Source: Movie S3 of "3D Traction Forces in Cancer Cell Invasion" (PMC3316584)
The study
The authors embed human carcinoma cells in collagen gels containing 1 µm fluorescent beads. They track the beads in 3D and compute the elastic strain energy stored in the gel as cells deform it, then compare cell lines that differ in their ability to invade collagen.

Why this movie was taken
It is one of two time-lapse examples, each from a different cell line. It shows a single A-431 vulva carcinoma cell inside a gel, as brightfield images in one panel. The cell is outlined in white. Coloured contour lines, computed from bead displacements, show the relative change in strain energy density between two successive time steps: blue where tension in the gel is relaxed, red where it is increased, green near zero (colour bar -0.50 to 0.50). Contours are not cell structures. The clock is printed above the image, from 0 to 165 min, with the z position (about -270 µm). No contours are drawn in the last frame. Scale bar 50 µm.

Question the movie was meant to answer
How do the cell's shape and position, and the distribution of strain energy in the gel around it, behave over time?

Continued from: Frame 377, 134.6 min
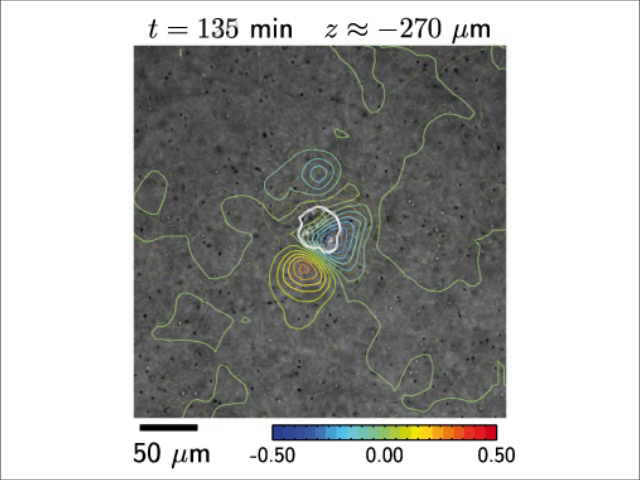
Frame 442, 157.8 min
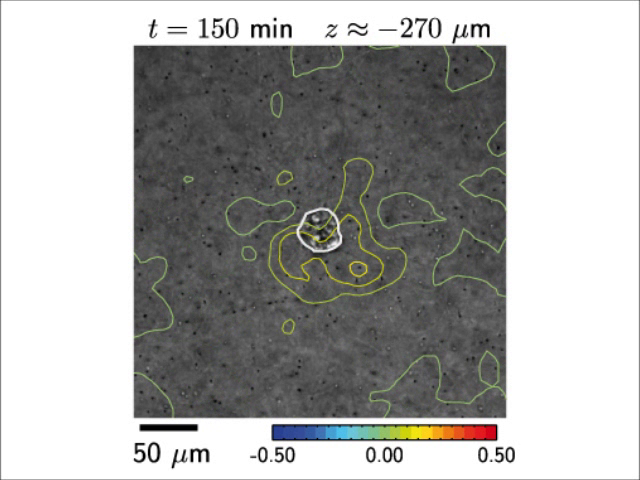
The A-431 cell is about to add a small, diffuse load to the collagen around its lower half instead of swapping a strong pull between flanks. In the 150 min map, which describes the step to 165 min, strain energy rises weakly from the lower site round to the neighbouring flank, with a narrow arm running up past that flank. The faint peak lies 20–25 µm beyond the edge, and no nearby gel shows marked relaxation.

The lower site, mapped as steeply loaded between 135 and 150 min, is not released. It gains slightly, so the cell may hold this pull through retained integrin adhesions, unlike its earlier bursts, which were released in the next step. A displacement error at 150 min would have predicted a fall here, but one at 135 min could still explain the earlier exchange. Beads below the cell moved inward by only about 0.1 µm over that step, so the mapped pull is uncertain in this plane. Those above it moved outward by 0.3–0.4 µm, in keeping with the mapped easing there.

The outline reached by 150 min is rounder, its lower indentation filled out, and the body remains in place. A modest, distributed rise in actomyosin tension would fit, without polarisation or invasion.

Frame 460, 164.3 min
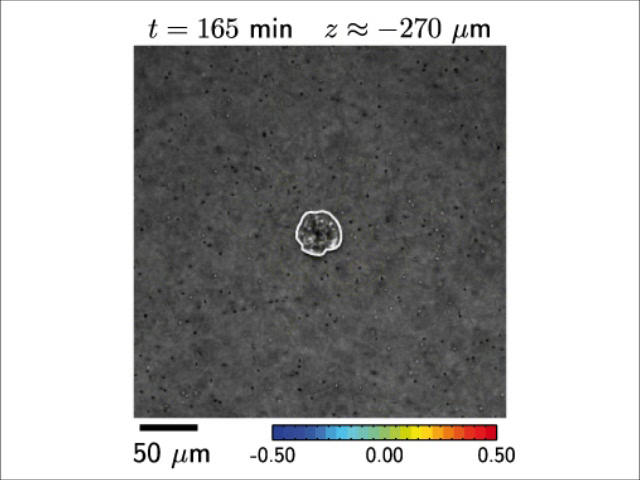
The A-431 cell ends the recording compact, roughly 40 µm across and in nearly the same place, so nearly three hours of fluctuating pulls have not become invasion. Its outline is rounder and about a quarter larger in area than at the start. Contours are absent at 165 min probably because no later time point exists for comparison, so this is not evidence that tension has vanished.

A map at 0 min and none at 165 min fits maps that each describe the step after their clock time, and the direction of bead movement agrees. The 150 min map's weak tightening therefore occurred while the cell reached its present outline. Its lower edge advances about 3–4 µm, with a small notch beside it, its upper edge follows by about 2–3 µm, and beads on one side of the lower gel move about 0.5 µm toward it. Modest actomyosin contraction may have drawn the body toward lower integrin anchorages, although slight refocusing could mimic this. Such short-lived, redirected pulling without polarisation would stretch and release collagen without carrying the cell forward.

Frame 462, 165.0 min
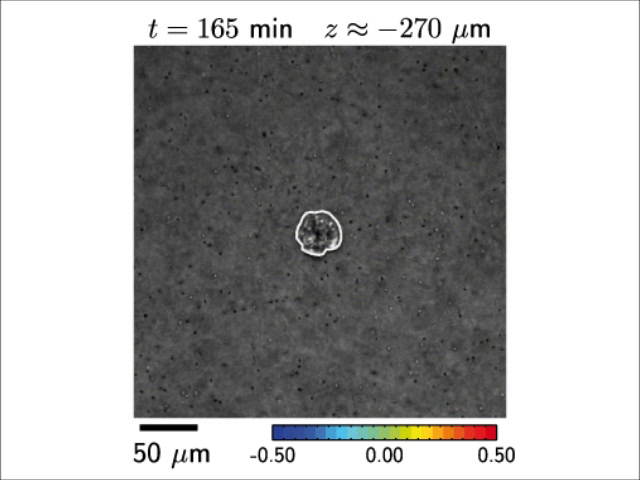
The A-431 cell shows no further change. The 165 min state is simply held while the last faint trace of the 150 min map clears, so this says nothing about whether the cell is mechanically quiet. The unobstructed view confirms a rounded, granular cell with a small notch in its lower edge and no resolvable protrusion into the collagen.

Over the whole recording the cell stays mostly compact. Its centre strays by about 8 µm around 60 min, when the upper edge withdrew, but ends only about 4 µm from where it began. Strain energy around it rises and falls at a few recurring sites. Collagen beyond the upper corner is back where it started, whereas some below the cell still sits almost 1 µm nearer to it, as if part of a lower pull is kept. Actomyosin pulling through short-lived or repeatedly reused integrin adhesions would explain this. What seems to be missing is a lasting front–rear axis that could turn pulling into advance, rather than the ability to pull. One cell in one plane, mapped as relative change, cannot show its total force or exclude slower invasion later.

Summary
A-431 carcinoma cells probably load collagen by actomyosin contraction through integrin adhesions, though neither is labelled here. Stretched fibres store strain energy and return it when contraction or grip eases. Each map describes the 15 min after its clock time, as bead movement confirms.

Mapped changes are weak until about 30 min, although beads creep up to 1 µm inward by 15 min. Strong tightening on one side at 30–45 min, while the cell spreads, is followed by release at 45–60 min, when its upper edge withdraws and a short side protrusion appears. The lower gel tightens at 60–75 min. At 75–90 min the lower gel slackens, the gel beyond the upper corner tightens steeply and the protrusion disappears. The upper gel drops off the scale at 90–105 min and keeps easing until 120 min. The maps then show the protrusion's former flank tightening at 120–135 min and exchanging load with the lower site at 135–150 min, but bead movement in this plane supports these last changes only weakly. Weak, diffuse tightening follows. At 165 min the cell is still compact.

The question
The movie answers this clearly for one cell in one plane. Its shape stays compact apart from a short protrusion (60 and 75 min) and a blunt nub (90 min). Its centre strays about 8 µm around 60 min but ends about 4 µm from its start, as frames 0.0 and 165.0 min show. Strain energy changes are uneven and short-lived. They recur at a few sites near the cell and change sign, as at the upper site in frames 77.0 and 92.3 min and the lower site in frames 120.3 and 134.6 min. No lasting front–rear pattern emerges.

It answers only partly for the total stored energy, because the contours show relative change. It does not show why the cell stays put, and one cell in one movie offers no comparison with an invasive line.

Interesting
First, the collagen behaves almost elastically at the upper corner. Beads there come 1 µm nearer by 45 min and 1.7 µm nearer by 90 min, yet return to within about 0.2 µm of their start by 60 and 120 min. In other work, collagen recovers almost fully from brief stress but keeps residual strain when stress is held longer (PMC5635002). Pulls this brief may therefore leave no lasting aligned track to follow. Confidence is moderate for the recoil and low for the consequence. Fibre imaging before and after each burst would test it.

Second, the cell appears to reload the same lower site (30–45, 60–75 and 135–150 min), with foci within about 5 µm, and to pull twice in an upper region, with foci about 20 µm apart. Retained adhesions or locally aligned fibres could act as lasting anchorages. Confidence is moderate for the bursts before 105 min, where beads move as mapped, and low for the exchange around 135 min, which a displacement error could create. The off-scale peak, about 30 µm beyond the cell, may also be exaggerated. Imaging paxillin and fibres every minute, with cell-free controls, would test this.

Third, shape and load change together: edges spread toward gel as it tightens (30–45 and 60–75 min) and withdraw as it recoils (45–60 and 105–120 min), and the nub lengthens while its gel tightens (75–90 min). The protrusion may also grip, since gel beyond its tip moved about 0.8 µm inward at 60–75 min, but it vanished by 90 min. Extension and traction may thus be coupled at each edge, with no single edge sustained as a front. Confidence is low to moderate, as refocusing can alter outlines. Actin and adhesion imaging, local Rac photoactivation and comparison with invasive cells would test it.

